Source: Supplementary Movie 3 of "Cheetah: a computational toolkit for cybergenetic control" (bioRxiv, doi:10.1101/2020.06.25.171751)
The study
The authors present Cheetah, software combining U-Net deep-learning image segmentation with cell analysis and feedback control, and compare it with ChipSeg, an Otsu thresholding-based method, on bacteria and mouse embryonic stem cells in microfluidic chips.

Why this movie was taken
It is a closed-loop control experiment. Mouse embryonic stem cells carry a Tet-On, destabilising-domain mCherry reporter that needs both doxycycline (Doxy) and trimethoprim (TMP); they were pre-induced overnight with both. After a 120 min initialisation, a relay controller uses the mean mCherry of Cheetah's "alive" mask to choose Doxy/TMP or plain medium (set-point 10 a.u.). Top row: phase contrast, mCherry, Cheetah alive mask, Cheetah dead mask, ChipSeg mask (masks white). Middle plot: mean mCherry over time (red, Cheetah alive; black, Cheetah dead; dark blue, ChipSeg; light blue, reference). Bottom plot: input (1, Doxy/TMP; 0, plain medium). One frame per 60 min, numbered #0 to #22; 20X objective; no scale bar.

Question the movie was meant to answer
How does mCherry in the cells compare with the reference during control, and how do the two segmentation methods' masks and fluorescence estimates compare?

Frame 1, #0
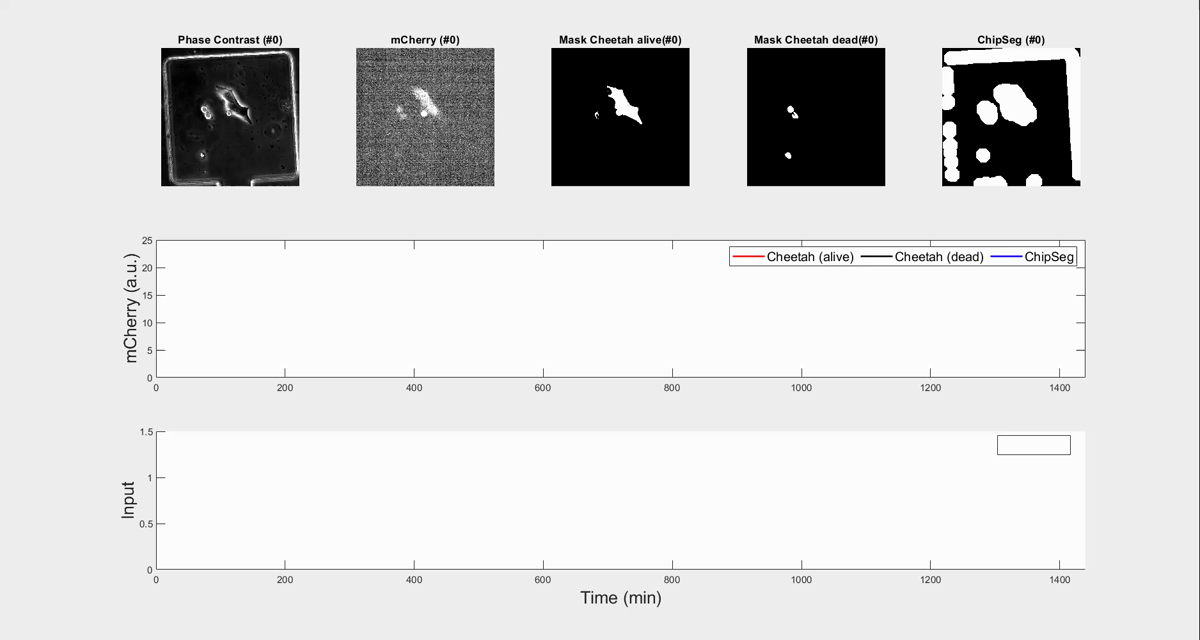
These mouse embryonic stem cells carry a reporter with two locks. In Tet-On systems, doxycycline lets the transactivator switch on the promoter, and TMP shields the destabilising domain so that the mCherry fusion escapes the proteasome. Without both drugs, synthesis should stop and existing protein should be degraded and diluted by growth, although leftover mRNA and slow mCherry maturation probably delay the fall. The relay controller uses this, giving drugs when live-cell mCherry is below 10 a.u. and plain medium when it is above. The experiment asks whether such an on/off input can hold a slow gene-expression system near the reference.

The cells start induced. One small, attached colony with pointed protrusions gives the strongest mCherry signal, as expected after overnight Doxy/TMP. Rounded, phase-bright cells beside and below it are mostly classed as dead; the pair beside the colony keeps weaker mCherry, which could be residual protein or autofluorescence.

Cheetah's alive mask follows the colony outline but also takes a sliver of the rounded pair. ChipSeg swells around the colony, includes the rounded cells and marks chamber walls as cells, so non-expressing area could dilute its mean. Neither the fluorescence nor the input plot has data yet.

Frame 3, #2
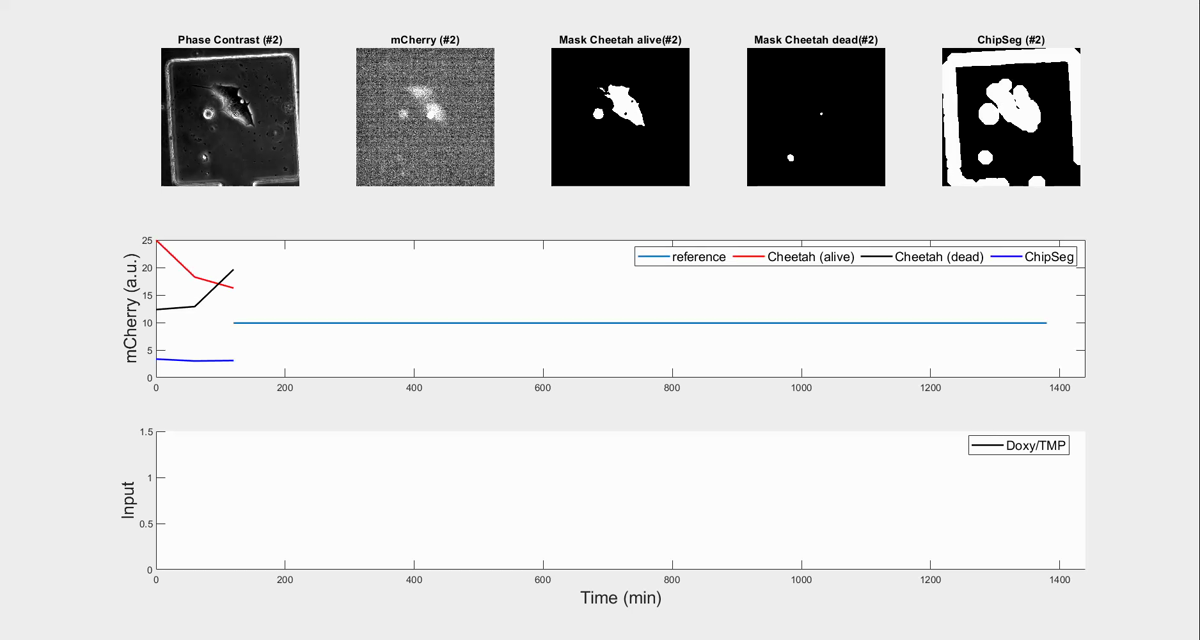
The cells are probably not losing mCherry yet; they are spreading. The live-cell mean drops from 25 to about 18 and then 16 a.u. over 120 min, but the area counted as alive grows by about 80%, so mean times area does not fall and rises by about 17%. The colony has broadened and its signal now sits in two patches, as expected if thinner cells give less mCherry per pixel without losing protein. The rounded, dimmer neighbour, mostly called dead before, is now classed as alive and also pulls the mean down. The input plot is still empty; in earlier control runs with this reporter the first 120 min were a calibration under continuous Doxy/TMP (PMC6775159).

The dead-class rise to nearly 20 a.u. is unlikely to be new synthesis: that mask is now one faint rounded cell plus a speck inside the bright colony. ChipSeg stays near 3 a.u. as its mask takes in still more wall; only about 13% of it is live-cell area, so it barely registers the change.

The reference now begins at 10 a.u., about half the live-cell mean of the first three time points, the rule used in those earlier runs. With live-cell mCherry above it, the relay should choose plain medium.

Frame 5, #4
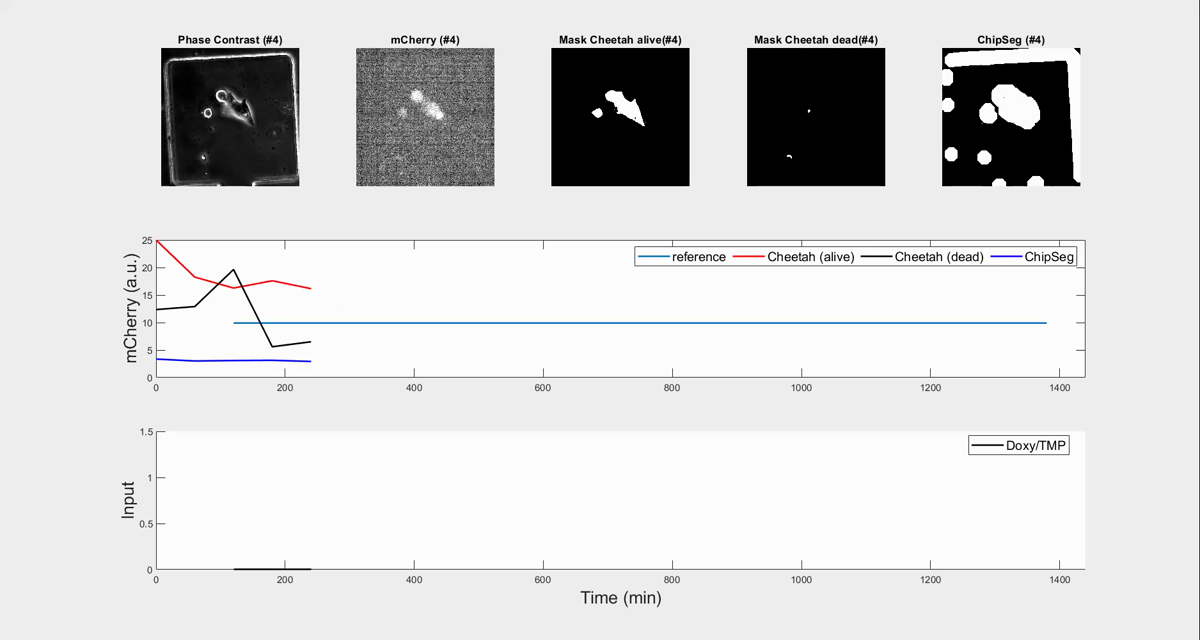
The cells have had 120 min of plain medium, as the relay rule predicted, and probably begin losing mCherry in the second hour, although the live-cell mean hides it. The input reads 0 from 120 min onward, while the mean goes from about 16 to 17.5 and back to 16 a.u. In the first hour mean times area is nearly unchanged. In the second, the live-cell area shrinks by about a fifth while the mean also slips, so the summed signal falls by roughly a quarter. Leftover drug and mRNA, still-maturing mCherry or slow turnover could explain the first hour's lag; this reporter's stability is known to persist partly after TMP removal (PMC6775159).

Cell shape hides the loss in the mean. The colony has become more compact, and a phase-bright, rounded cell now sits at its upper end with strong mCherry. Rounding thickens a cell and raises signal per pixel. This could be mitotic rounding or loosened adhesion; no division is visible.

The dead-class mean drops to about 6 a.u. when its mask loses the speck in the bright colony, leaving mainly the faint lower cell and then only a sliver of it, so it does not report faster degradation. ChipSeg stays near 3 a.u. even though its mask loses most of one wall, as other walls and background remain included.

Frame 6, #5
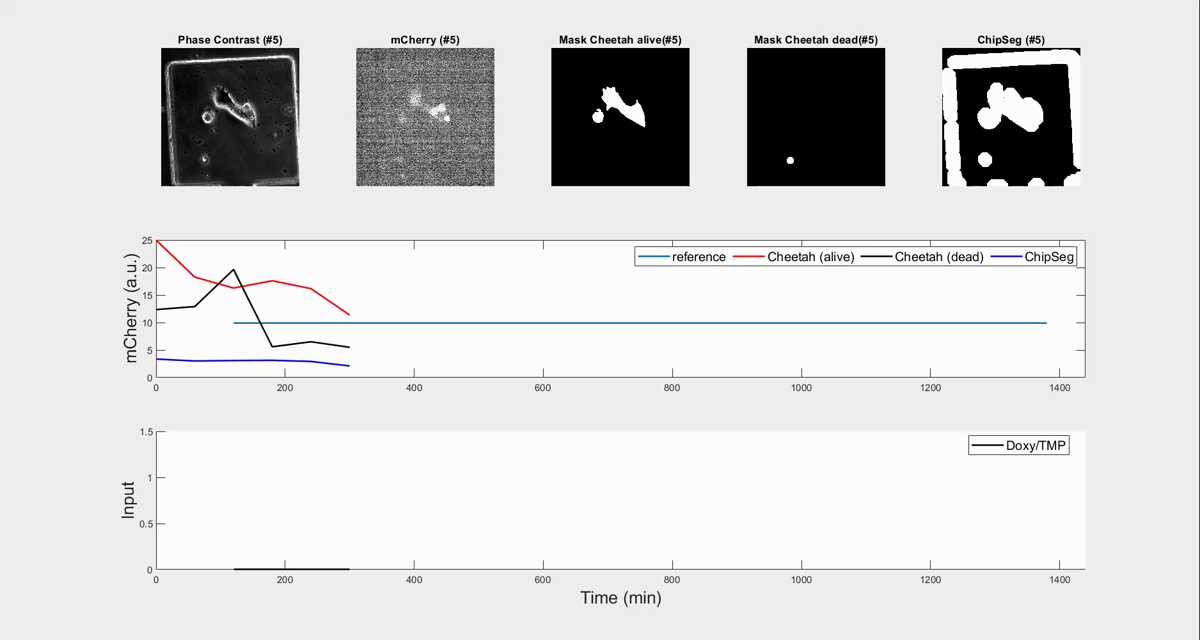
The cells keep clearing mCherry, but much of this hour's steep fall in the mean comes from spreading. In the third hour of plain medium the live-cell mean drops from about 16 to 11.5 a.u., nearly 30%, while Cheetah's alive mask, on the same colony and rounded neighbour, enlarges by about a quarter. Mean times area therefore falls only about 11%. That is still more than growth would give: mouse embryonic stem cells typically double in 10 to 15 h, diluting protein by about 5 to 7% per hour without removing it from the colony's total. Degradation after TMP loss, with transcription winding down, is the likely route; bleaching could add to it.

The loss is uneven. The upper colony dims where the phase-bright round cell is no longer seen, consistent with that cell flattening, while compact bright spots persist at the lower end, perhaps in thicker or slower-clearing cells. Input stays 0 because the mean is still above 10 a.u.

The dead mask now covers the lower rounded cell, with a low mean near 5.5. ChipSeg dips to about 2 a.u., but it has recaptured a wall and fused the neighbour to the colony, which dilutes its estimate.

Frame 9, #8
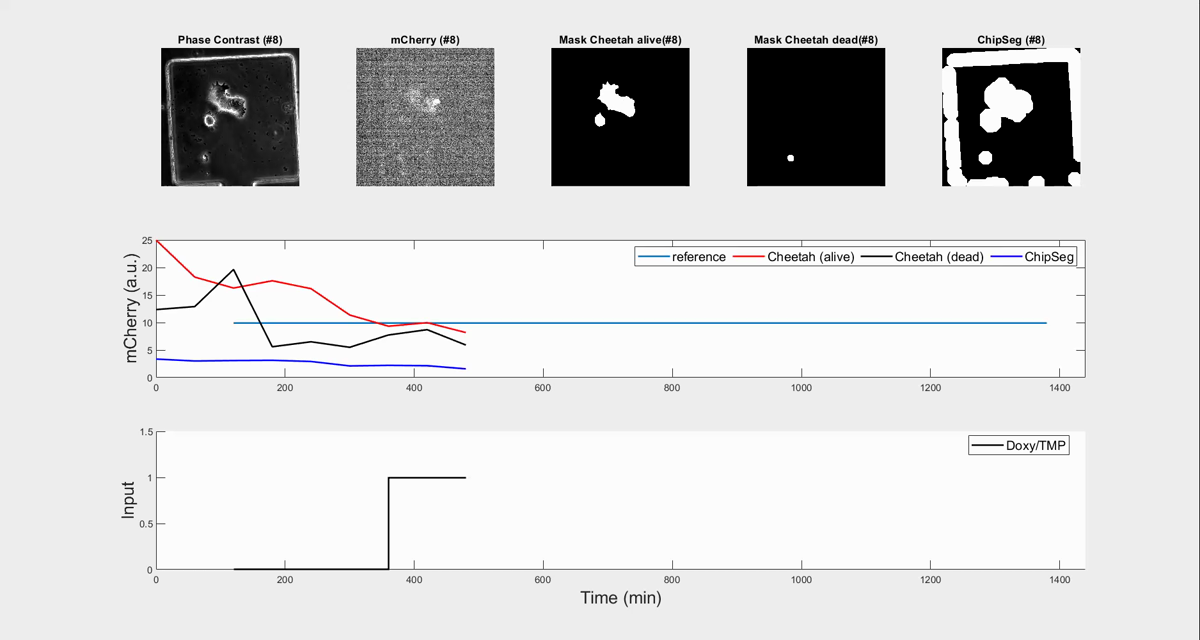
The cells' mCherry crosses below the set-point, and the relay returns Doxy/TMP, but two hours of drug have not yet restored the mean. It is about 9.4 a.u. at 360 min, when input switches to 1, then just under 10 and about 8 a.u. By 360 min, four hours after withdrawal, mean times area has lost about 54%, close to what 80% loss in 8 h would predict, the figure measured for this reporter elsewhere (PMC6775159). TMP can protect newly made protein quickly but cannot replace what is already gone. The cells probably hold little reporter mRNA and must restart transcription, translation and mCherry maturation.

Shape explains the small bump and the drop after it. The colony pulls in around a rounded, phase-bright cell until 420 min, propping up signal per pixel, then that cell flattens and the live-cell area expands by about a quarter by 480 min. The summed signal barely changes in this last hour, so loss may already be nearly balanced by new synthesis.

Cheetah's masks still separate the colony and neighbour from the lower dead-class cell, whose rise to nearly 9 a.u. and fall to 6 is probably noise in a tiny mask. ChipSeg, still including walls, drops below 2 a.u.; against a 10 a.u. set-point its estimate would have called for drug throughout.

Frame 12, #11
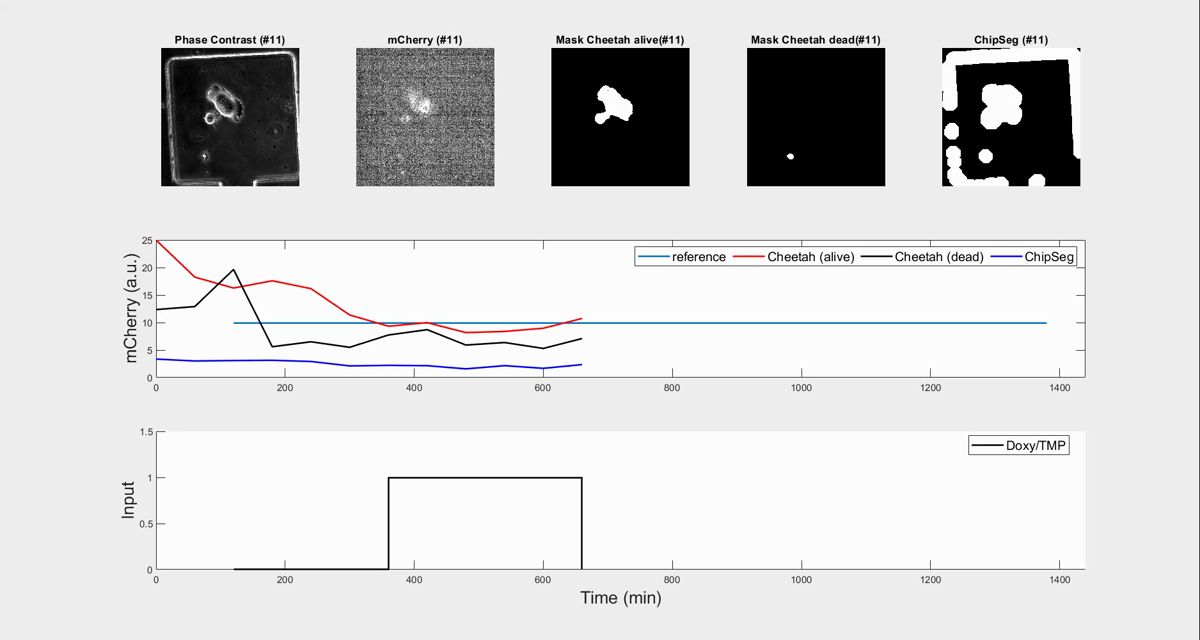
The cells have restarted mCherry production, and the reporter climbs back over the set-point after five hours of Doxy/TMP. The live-cell mean stays near 8.3 a.u. from 480 to 540 min, reaches about 9 at 600 and then 10.8 at 660 min, when the relay returns to plain medium. This slow start and later acceleration fit a gene that must rebuild mRNA before new, TMP-protected protein can accumulate and mature.

Shape does not explain the rise. The colony rounds its outline into an oval mound, but the live-cell area is about the same as an hour before and slightly larger than at 480 min, so mean times area gains over 40% across these three hours. The dead-class mean also gains almost 2 a.u. in the last hour, but ChipSeg's mask, which is mostly wall and background, gains only about 0.6, so a shared background shift of that size is ruled out. mCherry is clearer in the colony and also visible in its neighbour, whose mask now joins the colony's, supporting the alive label.

ChipSeg rises only to about 2.3 a.u., partly perhaps because it drops some wall, and against the 10 a.u. set-point would still call for drug. Leftover mRNA and drug could now carry mCherry higher.

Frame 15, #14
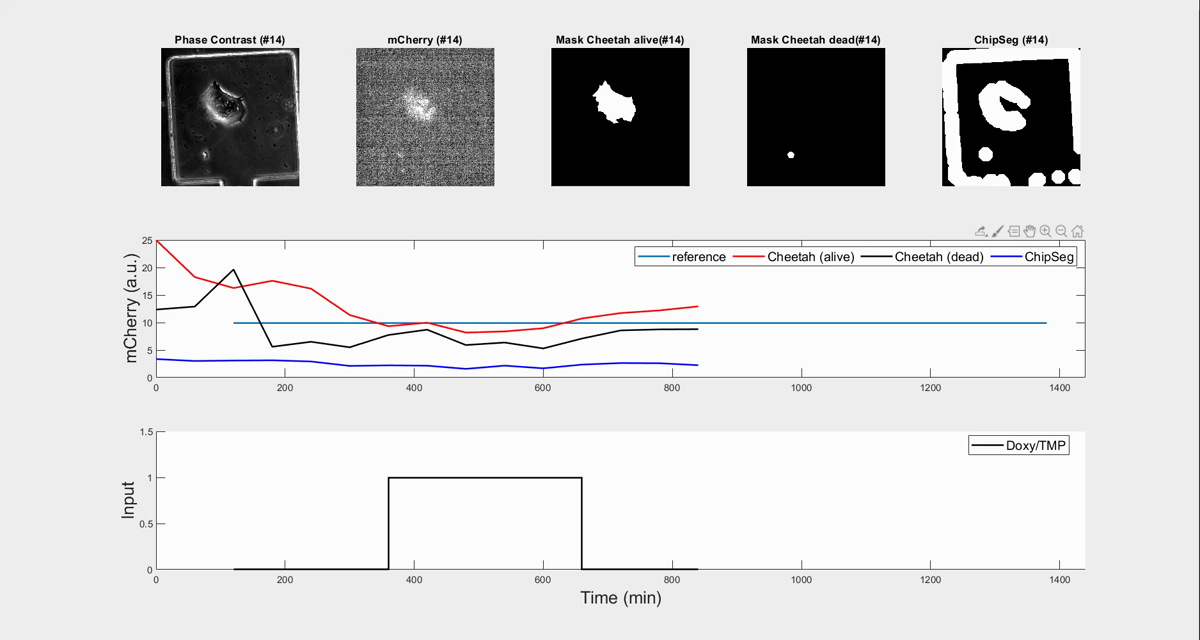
The cells overshoot the set-point: three hours after the relay switched to plain medium, live-cell mCherry is still rising, from about 10.8 to 13 a.u. The live-cell area grows by nearly a fifth at the same time, so mean times area gains over 40%; the cells must still be adding fluorescent protein. This repeats the lag after the first withdrawal. Messenger RNA and mCherry made during the drug pulse probably keep feeding the visible pool as the protein matures, while retained drug may slow TMP-dependent degradation.

The dead-class mean rises in the first hour, then stays near 8.8 a.u. while the live mean climbs, and ChipSeg's wall-dominated mean ends where it began, so a shared background shift cannot explain the gain. The rounded neighbour first elongates toward the colony, then is no longer distinct. The colony's mask enlarges in that hour by at least the neighbour's area, so it probably joined, though detachment between hourly frames cannot be excluded. The colony's outline becomes jagged, suggesting renewed spreading, which would normally lower signal per pixel.

Cheetah's alive mask keeps the whole colony. ChipSeg becomes C-shaped, omitting about a fifth of Cheetah's live area while keeping walls, and slips back to about 2.3 a.u.

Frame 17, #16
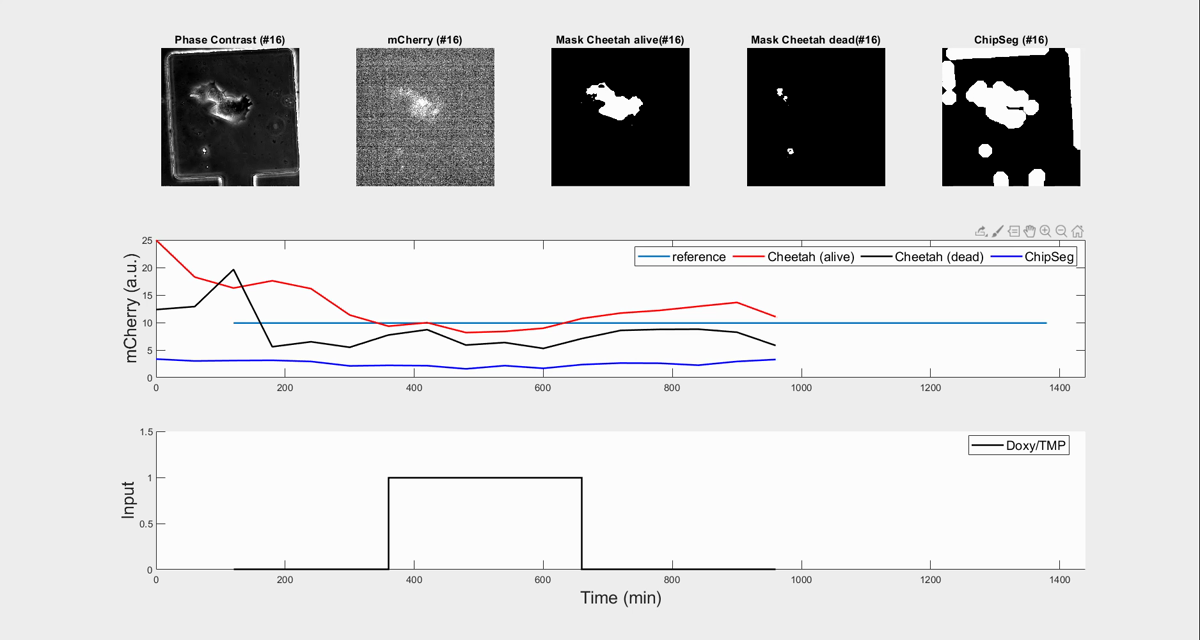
The cells' mean mCherry peaks at about 13.7 a.u. at 900 min, four hours after drug withdrawal, then falls to about 11 a.u. in the next hour, but much of that fall is spreading. The colony opens at 900 min around a rounded, phase-bright cell, then stretches into a lobed, spread sheet with about 10% more live-cell area. The mean loses nearly 20%, but mean times area loses only about 10%. The summed signal had already levelled off by 900 min, so production has probably stopped outpacing loss as leftover mRNA and maturing mCherry run down and unshielded protein is degraded. mCherry stays strongest in the core, while the extending upper lobe is dim, either thinner or weakly expressing.

The dead-class mean also drops, to about 6 a.u., as its mask breaks up and gains specks at the colony edge. ChipSeg's mean, taken mostly over walls and background, rises in that hour, so this is mask noise, not a shared background shift, and it isn't evidence of new death.

Input stays 0 because the live mean remains above 10 a.u. ChipSeg moves the opposite way, to about 3.3 a.u., probably because it drops much of the walls while still covering the colony.

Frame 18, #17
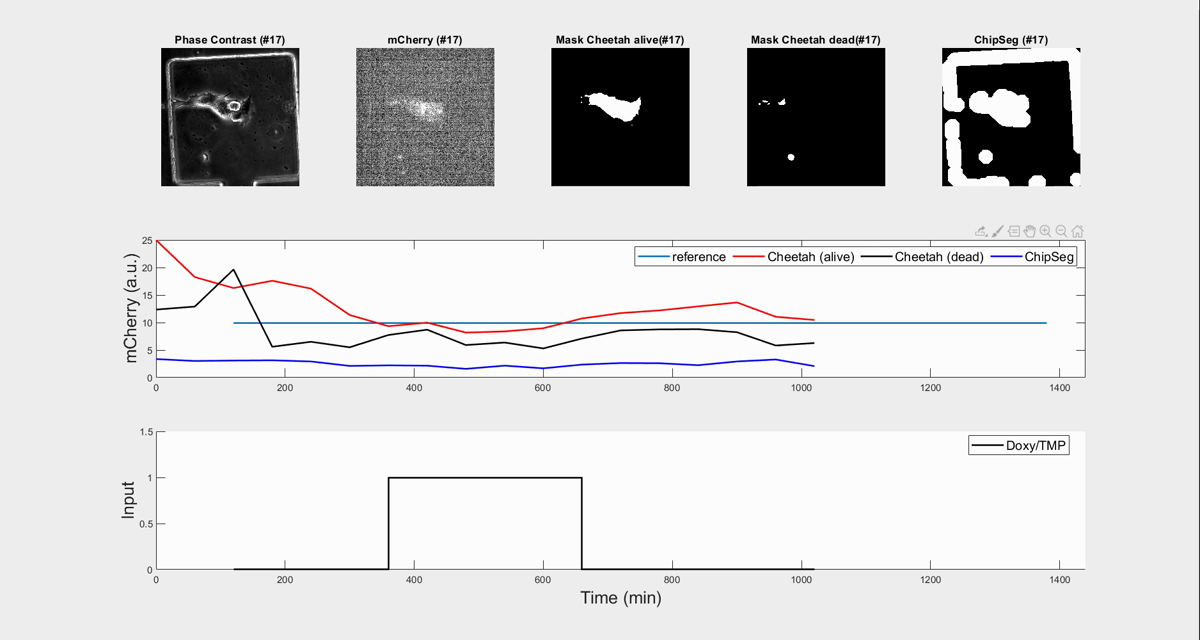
The cells now lose mCherry faster than the mean suggests. After six hours in plain medium the live-cell mean slips only from about 11 to 10.5 a.u., but the area counted as alive shrinks by about 16%, so mean times area falls by roughly a fifth in this hour. Little of this is bookkeeping: the bits Cheetah drops into its dead mask are small and dim. Dilution by growth would not remove signal from the colony as a whole, so degradation of unshielded protein is the likelier route, although bleaching or an unseen cell loss could add to it.

Cell shape hides the loss. The colony has drawn out into a tapered shape, its thin leading extension already reaching the nearby side wall, while a phase-bright, rounded cell appears in its thicker body. The extension carries little mCherry, and Cheetah leaves its tip out or calls bits of it dead, which keeps dim area out of the live mean. Rounding, perhaps mitotic or from loosened adhesion, also props up signal per pixel.

Input stays 0 because the mean is still just above the set-point. ChipSeg fills the colony but recaptures much of the walls, and falls to about 2 a.u.

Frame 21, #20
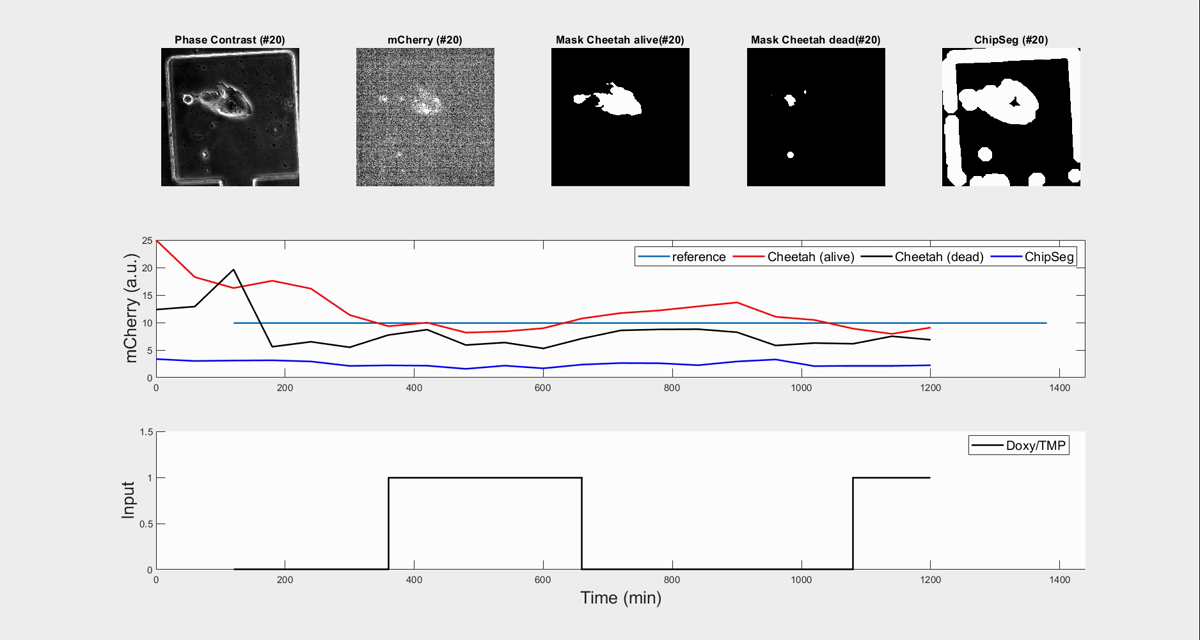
The cells fall below the set-point seven hours after drug withdrawal, and the relay returns Doxy/TMP at 1080 min, when the live-cell mean is about 9 a.u. It still slips to 8 a.u. an hour later, then recovers to about 9 at 1200 min. Some undershoot is expected while transcription and mCherry maturation restart.

The upturn comes too soon to be trusted as resynthesis, and cell shape accounts for it. Mean times area stays nearly level from 1080 to 1200 min, while the live-cell area expands by almost a fifth as the mean dips and shrinks again as it recovers. A cell at the colony's leading end, joined by a narrow neck, stretches along the side wall it had reached, and Cheetah adds dim slivers there. It then lets go and rounds up, phase-bright and with visible mCherry, beside a more compact colony; rounding raises signal per pixel and the slivers drop out. At 1140 min two small, phase-bright bodies also sit at the colony's edge and are gone an hour later. They are about half as wide as a rounded cell, so they could be blebs, debris or shed fragments; a division is not shown.

Cheetah calls part of the junction dead, probably a labelling error. ChipSeg stays near 2 a.u., holing the colony while keeping walls.

